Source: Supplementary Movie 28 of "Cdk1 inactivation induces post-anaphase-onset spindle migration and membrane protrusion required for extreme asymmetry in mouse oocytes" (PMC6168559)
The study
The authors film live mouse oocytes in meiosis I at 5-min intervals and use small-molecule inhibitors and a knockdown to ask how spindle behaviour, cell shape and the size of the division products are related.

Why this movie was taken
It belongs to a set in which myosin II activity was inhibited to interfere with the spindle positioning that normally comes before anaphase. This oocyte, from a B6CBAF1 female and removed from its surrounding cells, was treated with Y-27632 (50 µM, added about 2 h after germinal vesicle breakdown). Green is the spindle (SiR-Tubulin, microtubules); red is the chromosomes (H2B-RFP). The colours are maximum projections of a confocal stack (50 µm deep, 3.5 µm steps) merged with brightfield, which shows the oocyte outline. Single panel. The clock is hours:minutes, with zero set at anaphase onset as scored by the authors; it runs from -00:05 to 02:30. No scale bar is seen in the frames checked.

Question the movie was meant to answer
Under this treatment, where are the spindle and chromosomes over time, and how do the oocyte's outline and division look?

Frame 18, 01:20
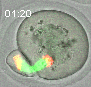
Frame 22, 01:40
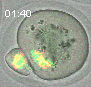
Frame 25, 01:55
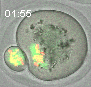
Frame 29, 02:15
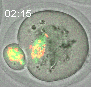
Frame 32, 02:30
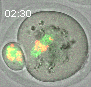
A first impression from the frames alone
The egg's half of the meiosis I central spindle may be recycled into the dominant pole of the meiosis II spindle. Seen: at 01:30 the egg-side tubulin lies between the H2B plate and the neck. At 01:35 to 01:40, as the bridge fades, a tubulin mass remains on the boundary-facing side of the plate and lies toward one end of it. From 01:45 to 02:15 the mass in that position is the larger end of the new assembly. The opposite end starts as a small faint tuft and becomes comparable only by 02:25 to 02:30. Inference: the weak early bipolarity noted before may be inherited, with one pole seeded by remnant midzone microtubules and the other grown anew. Midzone plus ends would have faced the neck, so reuse would require re-sorting of microtubules or transfer of pole material. Turnover with fresh nucleation in the same place is the main alternative.

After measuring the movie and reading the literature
Leftover division fibres seeding one new spindle pole?
In one drug-treated mouse egg, leftover fibres of the first division drew back to the egg's chromosomes and a new, briefly lopsided spindle appeared along them within minutes, but the images cannot show whether the old fibres built the larger end.

The test this idea needs, marking old tubulin and following it, cannot be run on these movies. The one other movie that can test the pole bias does not support it (0 of 1). The claim that old midzone fibres built the larger pole is therefore untested.

A mouse egg that has just shed its first polar body must quickly build a second spindle around its remaining chromosomes. In this single Y-27632-treated oocyte, egg-side tubulin lies between the plate and the neck from 01:15 to 01:30, centred 7-10 px from the plate. The bridge thins and is nearly gone by 01:40, while tubulin remains at the plate. Signal does not dip, but clipping makes this weak evidence of conserved mass.

The new array lies along the plate. From 01:45 to 02:10 its upper-left half carries about 1.15-1.38 times the other half, against 0.96-0.99 for meiosis I frames. At 01:40 the sign depends on the reference point. Both ends reach about equally far from the plate centre from the start, so the second end is thinner rather than late. By 02:15 the halves match, although chromosome-free green still favours the upper end until 02:30, partly because the chromosomes are off-centre.

Does the remnant turn into that end? Its direction, about -152 degrees, is nearly perpendicular to the plate, and the chromosome-free green shifts about 65 degrees in two frames. Swinging of old fibres and loss with regrowth look the same at 5 min. Some numbers favour the first reader: measured about the chromosomes, the future larger side leads at 01:15-01:20 (1.25-1.44) and at 01:35 (1.15-1.23). But it is level at 01:30 (1.01). A midpoint-based split points the other way, so I do not use either as proof.

In 4 of 5 other movies the remnant also draws back to the chromosomes. In Movie 1, untreated and sampled every 30 min, the bulkier end at 09:30 faces away from the neck (neck-facing over other, 0.82-0.85), later nearly even; the round array at 11:00 cannot be used. This is one weak counterexample.

I favour rapid chromatin-centred rebuilding with a passing imbalance, about 70%, inferred. It fits bipolar MII spindles within minutes of MII entry (PMC7253481) and known timing. The paper's Fig. 6c skips from 01:15 to 02:55, and Supplementary Figs 10 and 11 concern migration and F-actin. What remains new is a small, brief asymmetry in one oocyte.

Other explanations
1. Midzone remnant becomes mainly the larger pole (first reader), about 12%. FOR: continuous signal; the larger end is nearer the remnant direction (about 65 deg) than the other end (about 115 deg); about the chromosomes the upper-left side has 1.25-1.44 at 01:15-01:20 and 1.15-1.23 at 01:35; by the array's own axis at 01:35 that side holds 12.1k against 7.3k. AGAINST: 1.01 at 01:30; the remnant is nearly perpendicular to the new axis; 0 of 1 testable other movies agrees.
2. Remnant feeds both poles without bias, about 12% as sole account. FOR: no dip in signal, retraction in 4 of 5 movies. AGAINST: clipping, 5-min sampling; untested.
3. Only projection tilt or overlay, about 6%. FOR: maximum projections with 3.5-um steps, and a spindle that turns from 144 to 46 deg in the plane. AGAINST: the excess keeps its sign over seven frames and three thresholds. Depth cannot be tested.
4. Inhibitor effect: not separable; no opened untreated movie at 5-min intervals reaches a clear bipolar, separate MII spindle.

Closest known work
PMC7253481 (opened), nearest: live mouse oocytes, EGFP-Map4 and H2B; relatively rapid reformation of a bipolar-shaped MII spindle within 0.1 +/- 0.1 h of MII entry; Prc1 gathers at the anaphase I midzone. Same: quick MII bipolarity after anaphase I. Differs: no passage read follows the remnant or compares poles. Left as new here: only a transient unequal-ended array beside a retracting remnant, in one oocyte.
PMC6680117 (opened): 40 +/- 7 min to interkinesis, 40 +/- 7 min interkinesis, 70 +/- 20 min prometaphase II; timing fits a new array at 95-100 min. Follows chromosomes and centromeres, not remnant microtubules.
PMC2556383 (opened): TPX2 and MII spindle assembly; no remnant-to-pole link in passages read.
PMC7341875 (opened): related asymmetry study; no MII reassembly in passages read.
PMC8225387 (abstract only): C. elegans meiotic microtubules turn over within seconds; analogy only.

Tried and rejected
An argument that the opposite half was larger at 01:30-01:35 was dropped: it holds about the midpoint of the mask (0.47-0.82 on the plate axis at frames 17-21) but not about the chromosomes (1.01-1.23 at frames 20-21). Chromosome-free area alone was rejected because it follows chromosome position. In Movie 1 the green-only direction at 09:30 was rejected (28/28 pixels, offset 1.0 px); half ratios, neck-facing over other, are 0.82-0.85, 1.00-1.03 and 0.90-0.93 at 09:30-10:30, and 0.66-0.84 about the chromosomes; at 11:00 the array is round and the sign reverses (1.65-1.73), so unusable. Movie 30 half ratios (0.69-3.50) were unusable. Drift of the brightfield region was 1 px or less. Four queries on meiosis I to II reuse found no direct report; these cover only open titles and abstracts.

